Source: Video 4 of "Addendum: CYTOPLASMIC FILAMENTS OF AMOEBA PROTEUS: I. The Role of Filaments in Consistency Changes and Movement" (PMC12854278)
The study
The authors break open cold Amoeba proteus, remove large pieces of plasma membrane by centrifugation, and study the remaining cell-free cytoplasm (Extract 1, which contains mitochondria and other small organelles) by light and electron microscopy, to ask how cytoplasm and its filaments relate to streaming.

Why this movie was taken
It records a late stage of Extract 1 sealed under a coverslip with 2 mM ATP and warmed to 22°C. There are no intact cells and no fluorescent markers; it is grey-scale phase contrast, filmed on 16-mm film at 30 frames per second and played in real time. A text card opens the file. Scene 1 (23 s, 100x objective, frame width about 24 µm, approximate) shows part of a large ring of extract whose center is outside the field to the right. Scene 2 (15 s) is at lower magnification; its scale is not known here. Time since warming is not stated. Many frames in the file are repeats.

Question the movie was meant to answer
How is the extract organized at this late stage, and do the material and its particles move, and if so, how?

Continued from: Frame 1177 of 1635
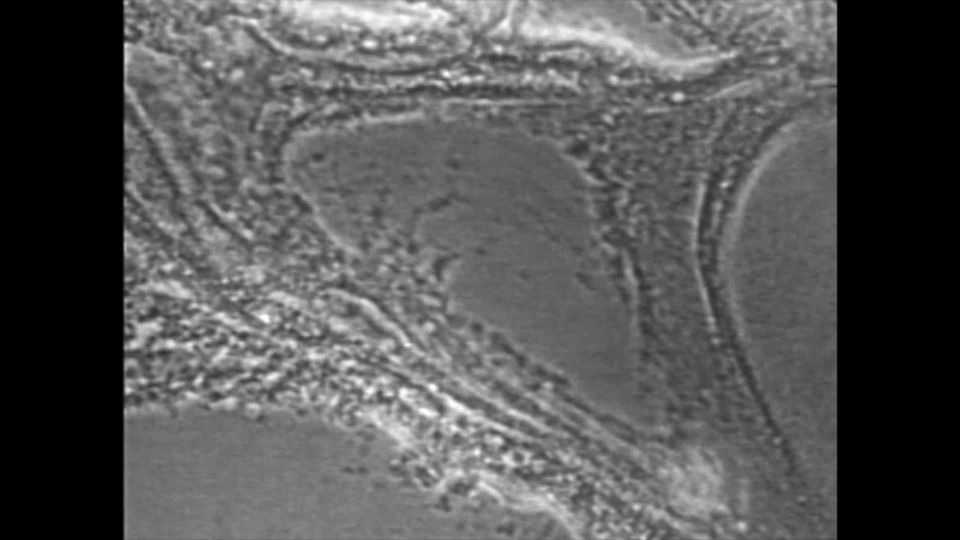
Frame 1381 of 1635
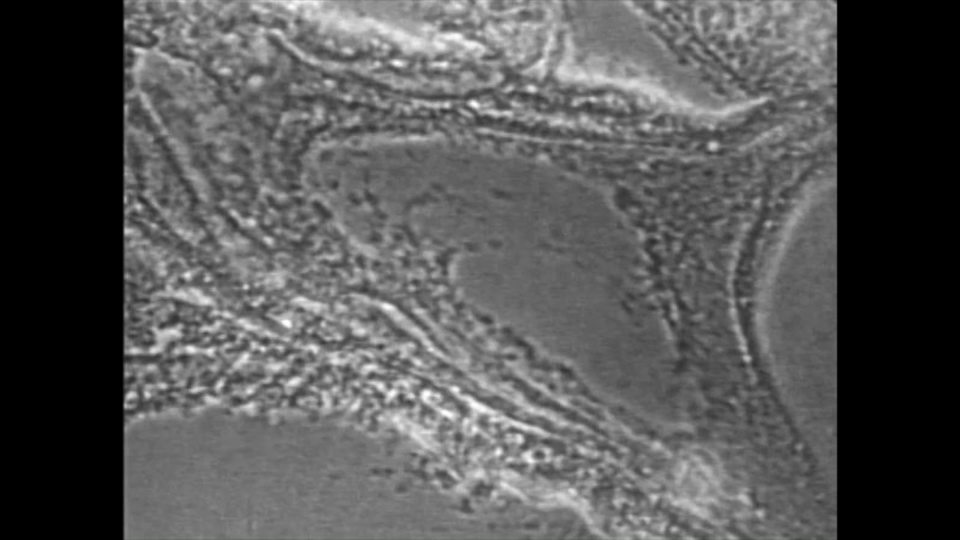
The strand network is shortening unevenly, the sign of internally generated force I was waiting for. The upper strand's junction with the strand between the two gaps sweeps about 4 µm toward the lower junction in roughly 6.8 s (about 0.6 µm/s). The granular patch at that lower junction moves less than 1 µm, and the lower-left strand slides about 1.4 µm along its own length, only a third as fast. Stage drift or bulk flow would carry everything alike. The strand between the gaps shortens by roughly 15%, yet stays taut, without buckling, so it is probably contracting rather than being pushed. It does not obviously thicken.

The upper strand, meanwhile, lengthens by about 5%, and the central gap shears into a flatter shape, as if one strand's pull stretches another. Granules largely keep their neighbours, so the gel still carries them. Actomyosin is the likely motor; strands beyond the field may also pull. The movement is steady, slightly faster at the end. The lower strands' slower, sideways slide suggests drag on the glass or opposing tension rather than firm anchoring.

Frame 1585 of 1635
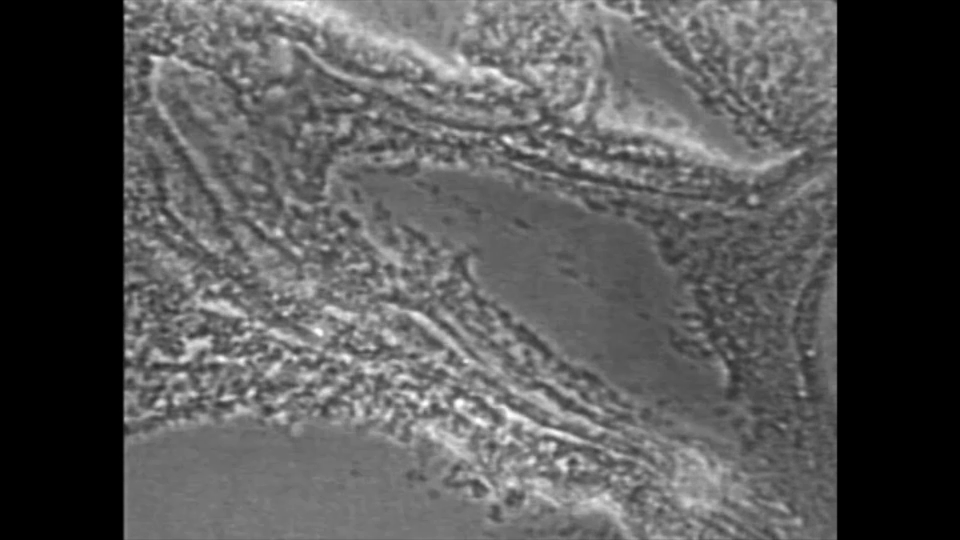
The strand network is still contracting, and more of it is now being drawn toward the lower right junction. The upper strand's junction with the strand between the gaps moves about 4.7 µm in 6.8 s, about 0.7 µm/s and fastest early on, while material midway along the upper strand moves about 3.3 µm and its far left end little more than 1 µm. Such graded motion fits a connected gel under tension better than drift. The upper strand tilts and stretches by another 5 to 7%; the strand between the gaps shortens by roughly another 15%, perhaps widening slightly, as expected of contracting gel. The central gap narrows between them.

The lower-left strand speeds up, sliding about 2.4 µm along its length instead of 1.4 µm over the same time, so whatever held it back is yielding or the pull on it has grown. Because the strand between the gaps also shifts bodily and the right-hand gap nearly leaves the field, part of the pull probably comes from gel beyond view. Actomyosin remains the likely, unidentified motor.

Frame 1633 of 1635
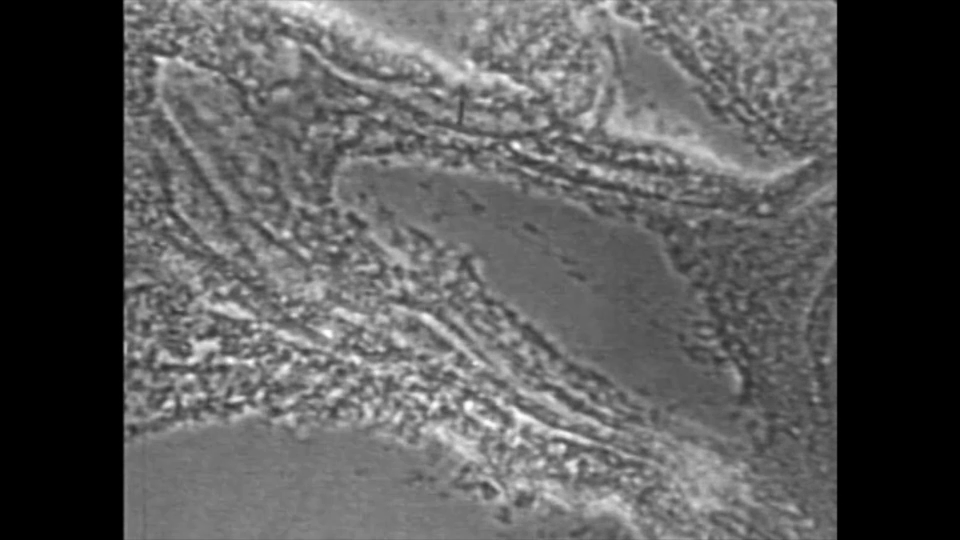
The strand network is still contracting when the film ends, with no sign of relaxing. The upper junction advances about 0.9 µm toward the lower right junction in 1.6 s, a steady 0.6 µm/s, while the far left end of the network moves roughly half that and the lower strands about 0.65 µm, mostly sideways. A little of the sideways shift may be film jump. The strand between the gaps keeps shortening slightly, by about 3%, and the central gap keeps flattening. Small particles in that gap mostly drift the same way, probably carried by fluid or faint residual gel.

Across both scenes, the late extract is a coherent gel that carries its organelles at about 0.35 to 0.7 µm/s without cells to drive it. ATP-driven actomyosin is the best explanation, though the film has no test of ATP or myosin dependence. In the ring scene, particles that ran smoothly toward and away from the band, parallel to the trailing fibrils, show that some transport was not simply towing; what drove those runs is not identified.

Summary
Amoeba cytoplasm with no intact cell gels, probably through cross-linked actin filaments, and then pulls itself together, most likely by myosin using the supplied ATP. Times assume 30 frames per second. From 8.0 to 31.1 s (frames 241–933), part of a ring, an organelle-packed band about 8 µm wide, advances toward its off-field center at about 0.4 µm/s, easing to about 0.35 µm/s. It shows no clear pause or loss of width. Most granules keep their neighbors, so the network carries them, while its bright strands fade, part or realign. Behind it, a patch of granules slows and is left in place by about 15–18 s, some organelles keep up, and others run independently, inward or outward, parallel to thin fibrils that point at the band.

A card separates the scenes. From 39.2 to 54.4 s (frames 1177–1633), thick strands surround fluid-filled gaps. The upper strand's junction moves at about 0.6–0.7 µm/s. The upper strand stretches by more than 10% in all, while the strand between the gaps shortens by nearly 30%, and the central gap flattens. Movement continues to the end.

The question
The movie answers most of this. It shows clearly that the late extract is organized as coherent, organelle-filled gel, a band in scene 1 and a strand network in scene 2, and that this gel moves. Frames 241–773 show the band advancing past nearly fixed spots; frames 1177–1585 show graded movement and strand shortening, which drift alone cannot explain. Particles move mostly with the gel, but not only so. Behind the band, thin lines persist for seconds, fan toward the ring and shift with the granules when the film frame jumps, so they fit the authors' trailing fibrils. Particles run smoothly outward against the gel at about 0.5–0.9 µm/s (frames 391–433, 607–655, 841–883), which towing cannot produce. A dense stretch slides outward along a fibril (frames 700–805). Direct attachment of a particle to a fibril is not resolved. The ring's center is never in view, so constriction of the whole ring is inferred. Motor identity and ATP dependence are untested here; in another Amoeba proteus extract, actin and myosin inhibitors markedly reduced movement [PMC3734023].

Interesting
First, the band moves inward at nearly constant speed without narrowing. Viscous drag may balance a steady pull, with shortening occurring around the ring rather than across it. The constant width is fairly certain; the explanation is a guess. Filming the whole ring, tracking granules for local strain, and cutting it with a laser would test it.

Second, two particles about 1 µm apart moved in opposite directions at the same time (around frames 403–433), and each later reversed. Motors on fibrils of opposite polarity could do this, and so could a recoiling fibril. The opposed runs are fairly certain, their cause is not. Inert beads tracked alongside labelled actin, with and without a myosin inhibitor, would separate these.

Third, one strand shortens while its connected neighbor lengthens by about 5% in each 7 s. Contractile strength may differ between strands, or gel beyond view may pull. I am fairly confident of the unequal strain, less of its source. Severing single strands, or locally blocking myosin in a wider field, would show which generate force.

